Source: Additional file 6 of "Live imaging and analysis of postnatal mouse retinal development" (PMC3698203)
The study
The authors set up a CO2-independent culture chamber for explanted newborn mouse retinas, introduce fluorescent reporter plasmids by electroporation, and film the tissue live so that individual cells can be tracked and their behaviour analysed.

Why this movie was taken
It is a control data set for tracking nuclei. Postnatal day 0 retinas were transfected with H2B-GFP (a histone fusion that labels nuclei; only transfected cells are visible), cultured for 20 h, embedded in agarose and imaged by 2-photon microscopy for a stated 24 h, one z-stack every 30 min (45 frames in this file). Stacks were generally shown as maximum intensity projections. Imaging was done at the folded edge of explants, giving a cross-sectional view with the apical-basal axis in the image plane; this movie carries no label saying which side is apical. Colours are an intensity heat map of the single GFP signal, added to help separate neighbouring nuclei; they do not mark cell types. Single panel; no scale bar or clock.

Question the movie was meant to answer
What do individual labelled nuclei do over about a day in the explant, in position, shape and number?

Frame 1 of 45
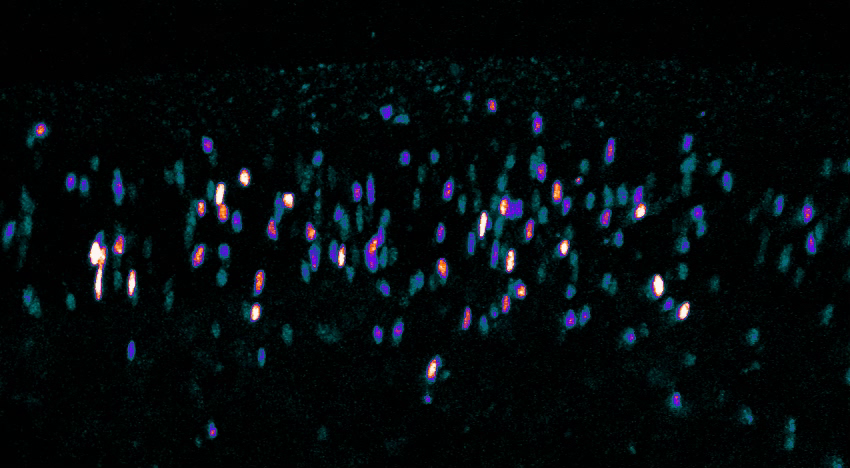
The newborn mouse retina is still building itself. Its neuroblastic layer is a pseudostratified epithelium in which slender progenitors span the thickness of the layer, mixed with newborn neurons. From other work, progenitor nuclei migrate with the cell cycle: they replicate DNA toward the basal side, move to the apical surface to divide, then disperse. Daughters that exit the cycle at this age become mainly rods, with some bipolar cells, Müller glia and late amacrine cells. H2B-GFP binds chromatin, so it reports the position, shape and division of each transfected nucleus, while untransfected neighbours fill the dark spaces between them.

At the start, the labelled nuclei are scattered through a broad band set back from the tissue edge, with few near that edge and few deep on the other side. Most are spindle-shaped and lie parallel to one another across the layer, as expected of interphase nuclei squeezed into narrow radial cells. The wide brightness range probably reflects plasmid dose and depth rather than cell type. A few nuclei near the edge are rounder or blocky, but one frame cannot show whether any are dividing. That edge may be apical; mitoses gathering there would support this. The film now asks which nuclei travel, divide or die.

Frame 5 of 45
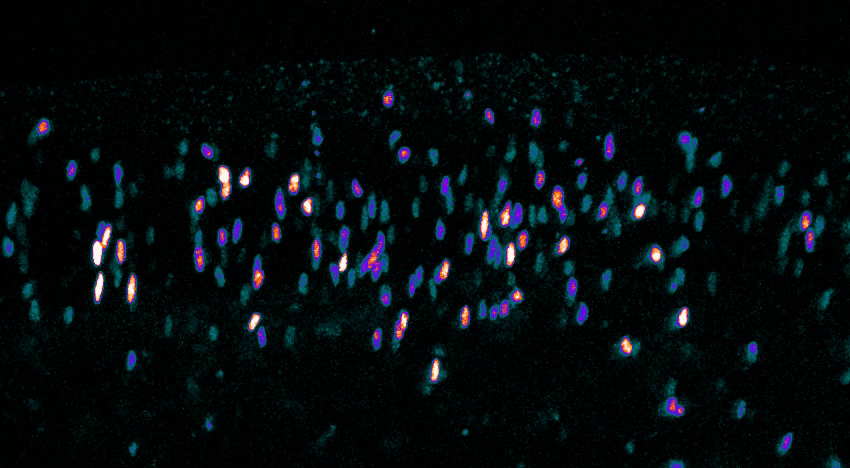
Over about two hours, individual nuclei travel along the radial axis in both directions while most neighbours hold their place, so the cells appear to move nuclei independently rather than the whole tissue sliding. In the central left part of the band, one bright nucleus climbs steadily toward the edge by roughly its own length. Deeper on the right, two adjacent nuclei part as one climbs and the other stays. A large bright nucleus near them shifts edgeward within a single 30-minute interval and then stops, if the dimmer nucleus that replaces it is the same one. Near the edge, a pair separates, one member moving outward and the other inward.

This fits nuclear migration in progenitors, probably driven by motors and actomyosin in directed moves, with passive displacement by crowded neighbours contributing. Newborn neurons repositioning could look similar. I see no convincing mitosis, and the tight bright cluster at the left resolves into spindle-shaped nuclei, more likely overlapping neighbours than daughters. Apical identity therefore remains open.

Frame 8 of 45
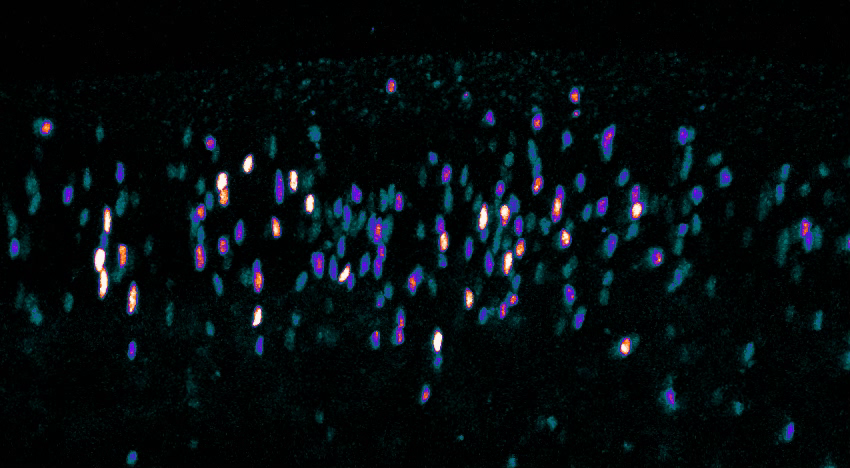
The tissue keeps moving nuclei in both directions along the radial axis, in uneven bursts rather than steady drift. Near the middle of the field, one nucleus starts compact not far from the edge and travels about two nuclear lengths inward, looking more spindle-shaped as it goes. A neighbouring nucleus rises about one length, mostly within the first 30 minutes, then nearly stalls. A bright deep nucleus holds still, stretches as it advances edgeward, then shortens again, as if pulled or squeezed through a narrow passage between cells, though the force itself is not visible.

A second compact nucleus brightens close to the edge while an existing one creeps outward. These could be progenitors approaching division, but neither shows a metaphase plate or separating daughters, so apical identity remains open. One bright nucleus on the right jumps edgeward and can then no longer be identified; it may have dimmed or left the imaged depth, so this is not evidence of death.

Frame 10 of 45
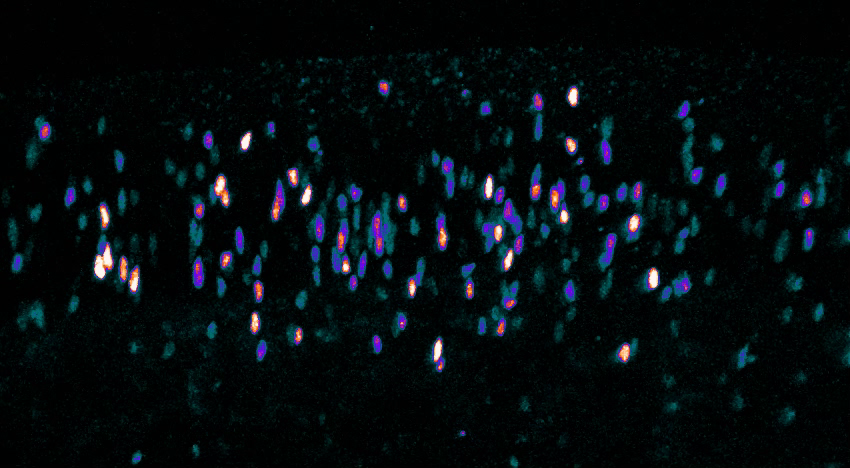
Progenitors and newborn neurons keep shifting their nuclei independently. In the middle of the layer, a bright spindle-shaped nucleus rises more than one length within the first 30 minutes, then stops, while its bright neighbour rounds up slightly and moves inward. Between the last two frames far more nuclei change place than in any earlier interval, some edgeward and others inward in similar numbers. Imaging probably paused or the field was repositioned there, so these moves cannot be read as 30-minute jumps. The opposite moves of close neighbours still argue against simple tissue drift; forces made within each cell and displacement by neighbours could both produce them.

Close to the edge, one compact nucleus brightens markedly with little net movement, through chromatin condensation or a change in depth. Farther left near the edge, a dim nucleus has moved almost a length outward and turned into a few bright, rounded clumps. Its chromatin may be condensing for mitosis, or the nucleus may be breaking up. No separating daughters are visible, so the apical side remains unproven. Two deep nuclei disappear across the same break, which says nothing reliable about death.

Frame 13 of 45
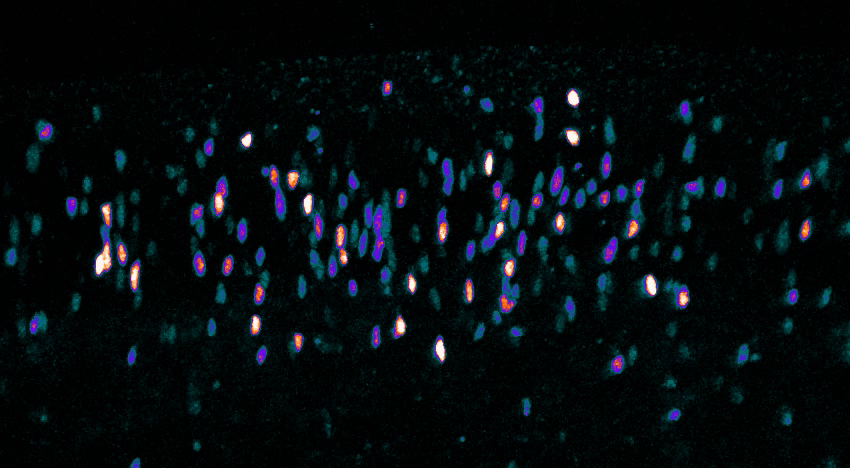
One labelled cell near the edge may be dying. The clumped nucleus first forms a short row of bright, rounded beads, then within 30 minutes leaves only faint material, a small speck and, just inward, a bright sphere about half a nucleus long. Mitosis should have left two matched daughters; none appear, so nuclear fragmentation is the better reading, though a dividing cell crossed by another object is not excluded.

Nuclei in the crowded middle of the layer work past one another. On the left, two touching bright nuclei come side by side and then swap order along the radial axis. Nearby, a long, uneven shape separates into two nuclei as one moves edgeward; these are probably overlapping neighbours rather than daughters. Movement remains saltatory: a bright mid-layer nucleus jumps about one length edgeward in the first 30 minutes, then stays near its new position. Deeper, one nucleus climbs until it meets another, the reverse of a division.

The compact nucleus that had brightened near the edge stays bright without dividing 90 minutes later, weakening the idea that it was entering mitosis. The one just below it becomes blockier, but no plate or daughters are visible, so the apical side remains unproven.

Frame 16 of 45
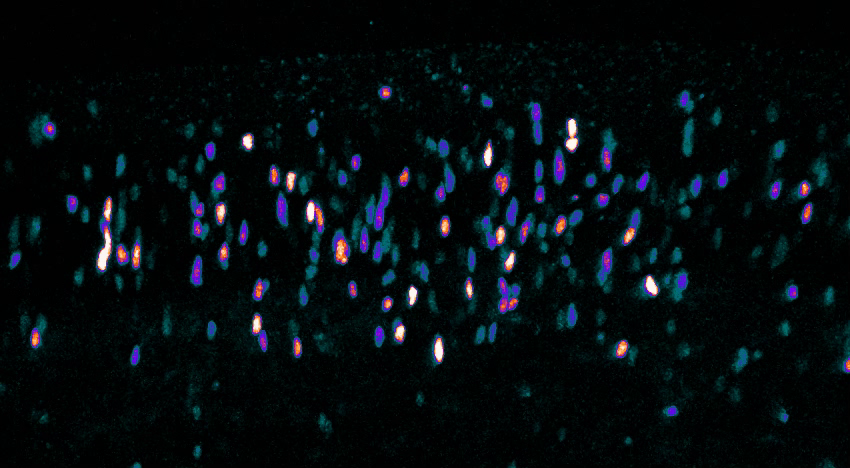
Two compact nuclei near the edge are not entering mitosis so far. The outer one turns back into the layer, creeping for the first 30 minutes, then travelling more than a length in the next hour and lengthening as it goes. The blockier one below drifts inward slightly before the two touch, so contact alone cannot explain its shift. Their approach weakens my suggestion that they were condensing chromatin for division. The outer cell may instead be a progenitor after an unseen division or a newborn neuron returning inward, but the movie does not show which.

In the middle, one nucleus climbs beside its neighbour within 30 minutes, and the two then overlap: another convergence that could be misread as a division in reverse. To their left, a stretched nucleus shortens as it advances edgeward, while the one beneath it separates from its bright neighbour, again suggesting squeezing through narrow gaps.

The small sphere left where a nucleus broke up persists for an hour and is then no longer seen, as expected if debris is cleared, though it could also have left the imaged depth. At the far left a dim nucleus climbs about a length edgeward. No clear mitosis appears, leaving the apical side unproven.

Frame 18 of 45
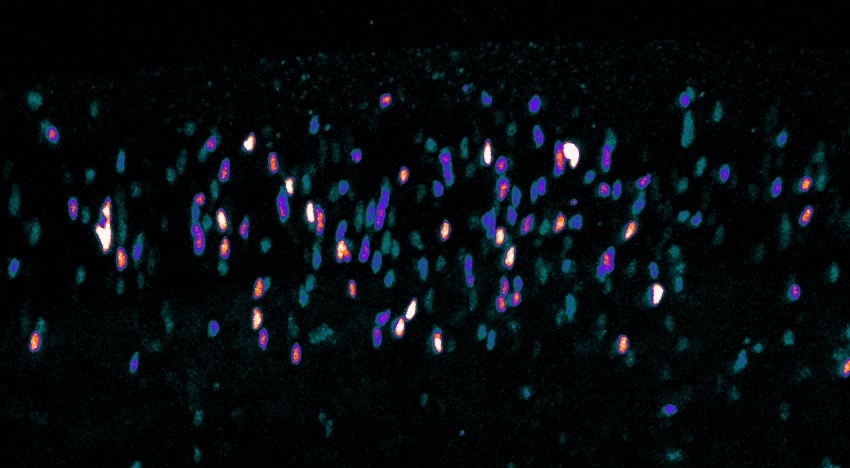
A progenitor at the far left is probably preparing to divide. Its dim nucleus climbs about one and a half lengths in an hour, leaving a brighter neighbour behind, and becomes compact and round near the edge. That fits migration in G2 followed by mitotic rounding, but rounding alone does not prove it.

The retina's labelled cells keep exchanging radial positions, and near the edge two neighbours appear to be passing. The bright outer nucleus continues inward and covers its blockier partner within 30 minutes, leaving one oval; a tapered end then emerges on the inner side. Nuclear fusion is not implied: they probably overlap at different depths, though I cannot tell which leads.

In the middle of the layer, a broad, mottled shape resolves first into two overlapping nuclei, then into two separated radially, mainly as one advances edgeward. With no visible plate, neighbours uncovering one another is more likely than division. Closer to the edge, a touching pair stays put, then parts as its outer member moves outward and becomes more compact.

Meanwhile, two neighbours deeper in the layer move inward, so traffic remains bidirectional and the apical side unproven.

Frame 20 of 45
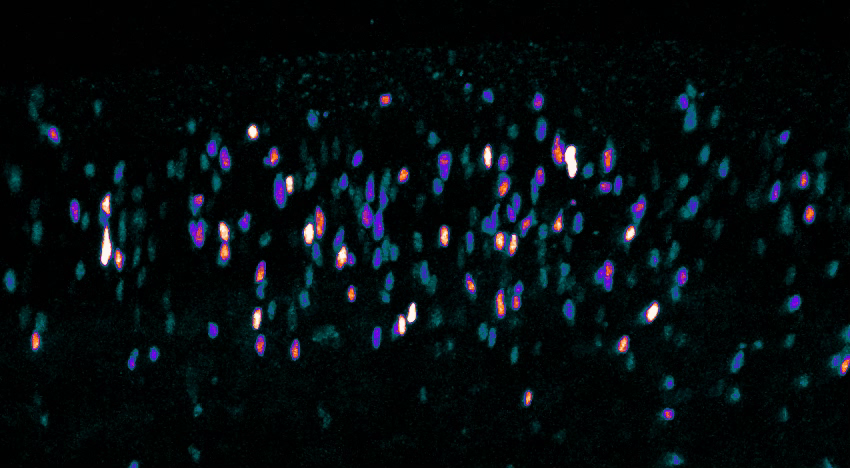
The rounded progenitor at the far left divides, the first convincing mitosis so far. Within 30 minutes its single round nucleus is replaced by two compact bodies joined at an angle, fitting late anaphase, and 30 minutes later two longer, dimmer nuclei lie one above the other, as chromatin decondenses. It had just climbed to this edge, which supports the edge being apical, although one dim division is thin evidence.

Neighbouring cells in the middle of the layer move their nuclei past each other in opposite directions. One nucleus climbs about a length edgeward, mostly in the second half-hour, while the long shape beside it resolves into two as its inner member slides inward. On the right, a bright deeper nucleus moves inward in the first 30 minutes, then stops. The bright nucleus at the far left of the mid-layer stretches inward away from its outer neighbour, probably squeezing through a narrow gap.

The overlapping pair near the edge passes through a two-lobed shape to a long one, so their passing remains unresolved. To the left, a bright nucleus creeps edgeward and rounds up, possibly preparing for mitosis, but shows no plate. Deep in the layer, a second nucleus appears beside a stable one and a bright nucleus vanishes, both more likely changes of depth than division or death.

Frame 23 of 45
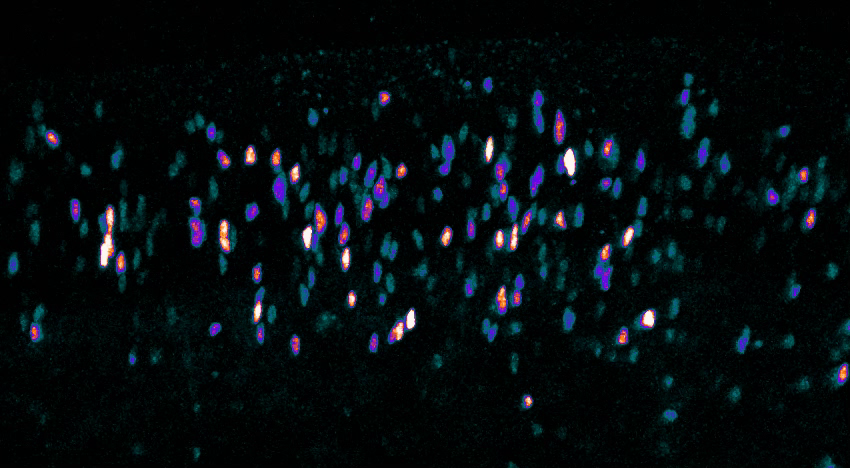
The two sister nuclei at the far left leave the edge unequally. They overlap for 30 minutes, then come apart, so that after 90 minutes one lies about two lengths inside the division site and the other only about half a length. The split persists as they move apart, which strengthens the case for a real division and for this edge being apical.

Cells in the middle of the layer keep slipping their nuclei past one another. Three nuclei crowd together, and within 30 minutes one rises about a length while another merges in outline with the bright one, then emerges on its edgeward side. Three nuclei enter and three leave, so this is probably a passing, not a division. Nearby, another climbs over a length in 30 minutes until it overlaps its neighbour.

Closer to the edge, the bright nucleus I thought might be preparing for mitosis holds for 30 minutes, then travels over a length inward without a visible plate or daughters. Its rounding was therefore a poor predictor of division. Two others jump edgeward in the second half-hour and then stop. Deeper at the far left, the outer nucleus follows its stretched partner inward as that partner shortens, consistent with a shared narrow path. Some deep nuclei dim without visible fragments, so death is not shown there.

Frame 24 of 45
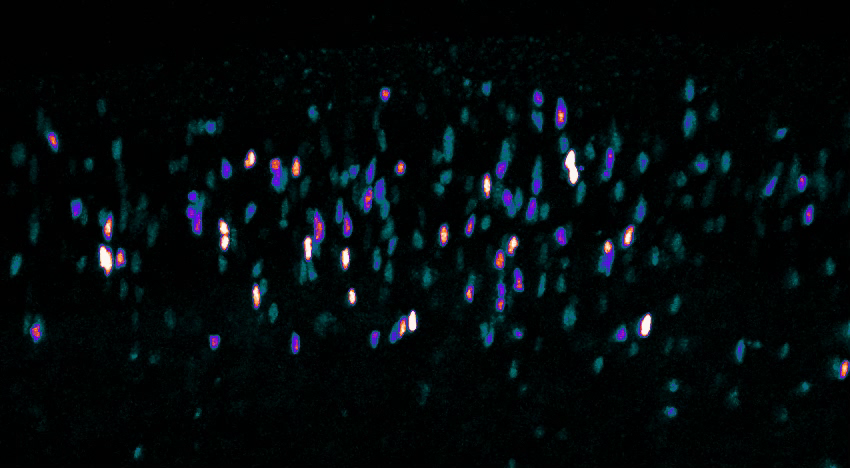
Cells in the middle and outer layer keep moving their nuclei both inward and edgeward, in about equal numbers and each by its own amount. A bright spindle-shaped nucleus fairly near the edge travels more than one length inward. In mid-layer, one of two bright side-by-side nuclei also drops about a length, while its partner shortens and moves less. Another, closer to the edge, advances outward. The whole image also dims in this step and more nuclei than usual cannot be matched, as if imaging paused or its settings changed, so the moves may have taken longer than 30 minutes and a dimmer nucleus need not be dying.

The brightest outer body lengthens and gains a waist, forming two equally bright lobes along the radial axis. Two bright nuclei converged and merged in outline here earlier, so the second is most likely emerging from behind the first. A late division is less likely, since no plate preceded the lobes.

Deeper, a long mottled nucleus gives way to two dimmer, compact bodies while two neighbours beside it converge, making overlap likelier than division. At the far left, the touching pair separates, as expected of neighbours.

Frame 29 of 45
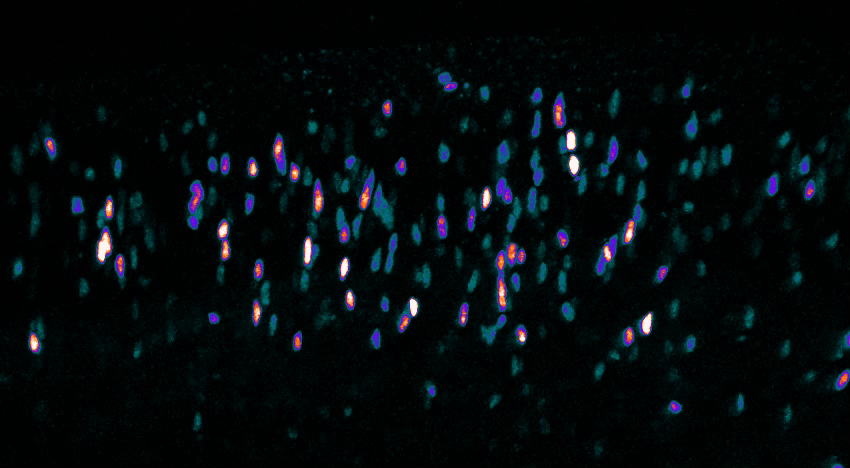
Another progenitor near the edge now gives a clearer candidate mitosis. Its dim, elongated nucleus travels edgeward by about two lengths, fastest in the first hour and then slowing, as it broadens and rounds close to the boundary. In the latest frame two compact bodies lie there, the inner one brighter, bar-like and nearly parallel to the surface. This sequence fits G2 migration followed by chromosome condensation and probably anaphase, which in vertebrate neuroepithelia is confined to the apical surface (PMC2791877). It strengthens the case for this edge being apical, but a second nucleus arriving from another depth remains possible until the daughters are followed.

The bright two-lobed body splits, touches again and then stays separated, without either lobe changing like a decondensing daughter. The two bright nuclei that merged there earlier have probably finished passing.

In mid-layer, one nucleus climbs gradually away from its bright neighbour, which holds its place, so radial traffic remains cell-specific.

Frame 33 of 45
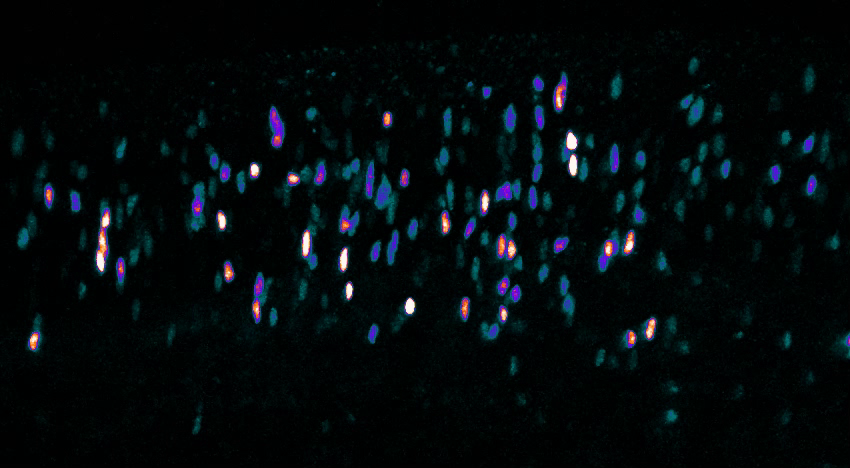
The candidate mitosis near the edge now looks real. The two compact bodies are gone within 30 minutes, and two dim, elongated nuclei lie beneath that spot, as expected once sister chromatids separate and chromatin decondenses, spreading the H2B-GFP. They move inward unequally: one travels about four nuclear lengths in two hours, fastest in the first hour, while the other starts slowly and covers just over one. Their identity across the first gap is inferred, but two nuclei leaving where one arrived strongly supports this edge being apical. The unequal pace shows that sisters disperse independently; it does not reveal whether either left the cell cycle.

Elsewhere, a bright nucleus on the outer left side of the layer slips inward past a longer, dimmer neighbour within one 30-minute interval, reversing their order. At the far left, another moves inward more steadily. Deeper, one fades beside a stable bright nucleus without visible fragments, so death is not shown.

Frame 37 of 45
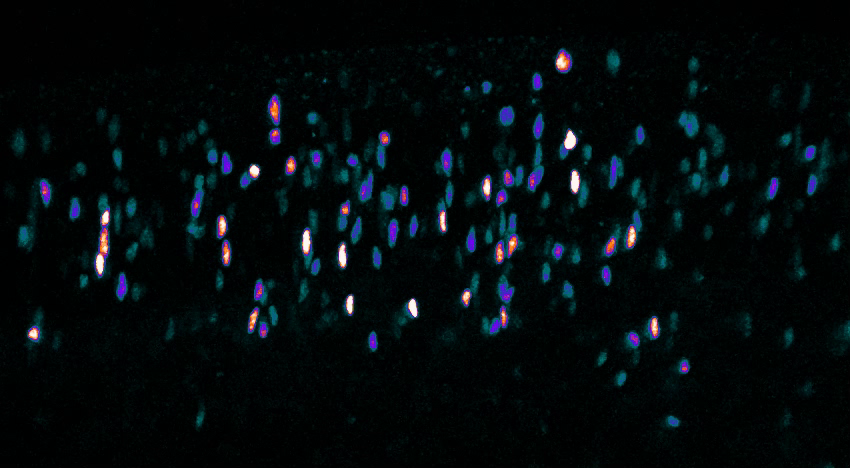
A dim progenitor at the right end of the outer edge divides. Its elongated nucleus waits beside the boundary, and within one 30-minute interval two small, matched bodies lie there side by side, parallel to the surface, as in late anaphase. They overlap as one long shape 30 minutes later; then two thin nuclei lie in line, about two and four lengths inside the division site, probably the sisters dispersing unequally.

Another, brighter progenitor at the edge is probably preparing to divide. Its elongated nucleus climbs nearly two lengths over two hours, shortening and broadening until it is almost round beside the boundary. That fits G2 migration and rounding before mitosis, although its chromatin shows no plate and an earlier rounded nucleus failed to divide. A dimmer neighbour just inward also rounds up, with little net movement.

Other cells move both ways. One compact nucleus drops inward mostly in the first 30 minutes, then slows to a stop. On the outer left, a long shape resolves into two nuclei as its outer member advances, probably neighbours uncovering each other. The earlier bright pair keeps separating, mainly because the inner nucleus moves inward. In mid-layer, a nucleus brightens for 90 minutes, then dims by about 40% while still in place, so a change of depth is likelier than division or death.

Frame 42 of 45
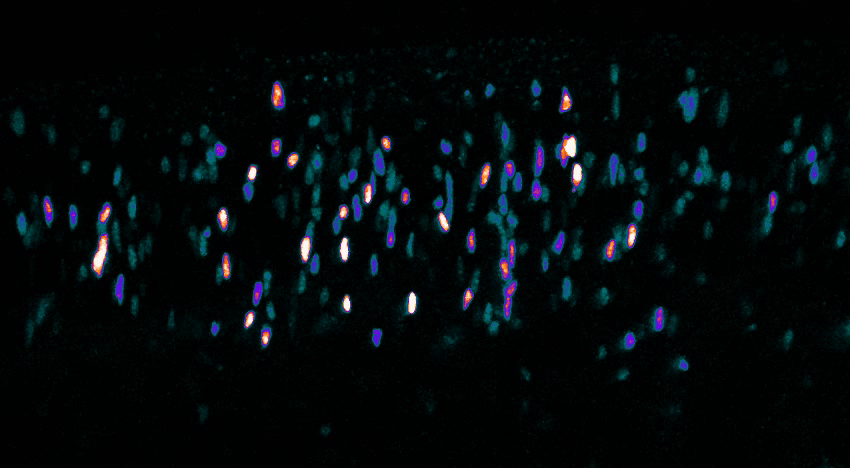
The predicted mitosis happens. Within 30 minutes the rounded progenitor at the outer edge becomes two bright bodies joined in a V, probably late anaphase, with sister chromatids parting. The sisters then leave unequally: one dashes about three nuclear lengths inward within the next 30 minutes, goes about one more, and stops beside the bright pair. The other lingers at the surface, then descends about two lengths, mostly in one later burst, and stalls.

A dimmer cell right beside the same boundary divides almost in step. Its nucleus rounds, turns mottled as chromatin condenses, and 30 minutes later forms two lobes spread parallel to the surface. Two nuclei then lie side by side, and both can be followed: one drops about two lengths within an hour while the other stays at the boundary, later moving about one length in. A third cell, the neighbour that had rounded, probably divides too: it becomes two small side-by-side bodies slightly nearer the edge, replaced by elongated nuclei one above the other, whose identity is less certain.

Unequal dispersal thus recurs, though it does not reveal fate. With these divisions clustered at or near one side, I now read this edge as apical, where progenitor mitoses occur in other work.

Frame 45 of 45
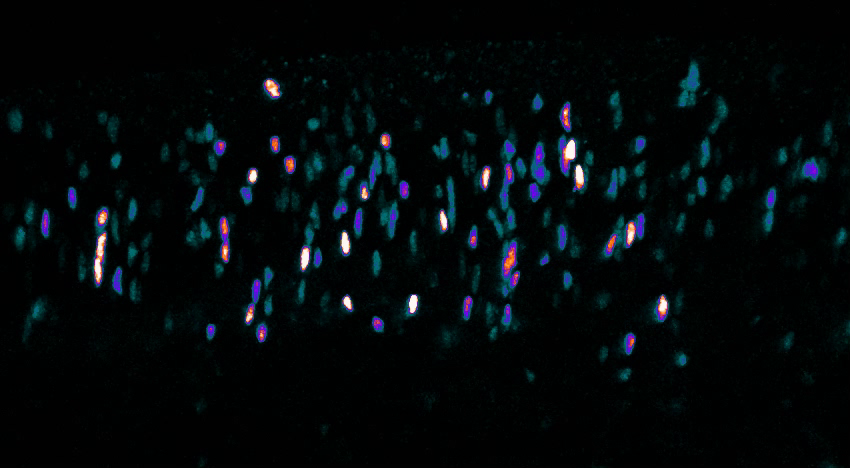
Two more progenitors are probably in mitosis at or near the apical edge as the movie ends. One bright nucleus stays near the boundary, radially elongated for the first hour; in the final 30 minutes it shortens, tilts and brightens into a compact, uneven body, fitting condensed chromatin being turned on a spindle. Toward the far left, a dimmer nucleus swells and rounds, becomes a smaller, brighter, oblique bar, and is then replaced by a long dim shape. That could be condensation followed by two overlapping daughters, but separate daughters are not visible in either cell.

The later-descending sister from the previous bright division creeps less than one length further inward and stays elongated, consistent with a decondensed interphase nucleus.

Deeper, neighbours keep rearranging. At the far left, a long bright body resolves into stacked nuclei that then touch again; to their right, two nuclei converge from opposite directions. Neither suggests division. A deep nucleus brightens while climbing about half a length, but may simply have changed depth.

Over the movie, labelled nuclei travelled both ways in bursts and stretched past neighbours, and the recognisable divisions occurred at or near the apical edge. One early nucleus near that edge probably broke up; no other death was evident.

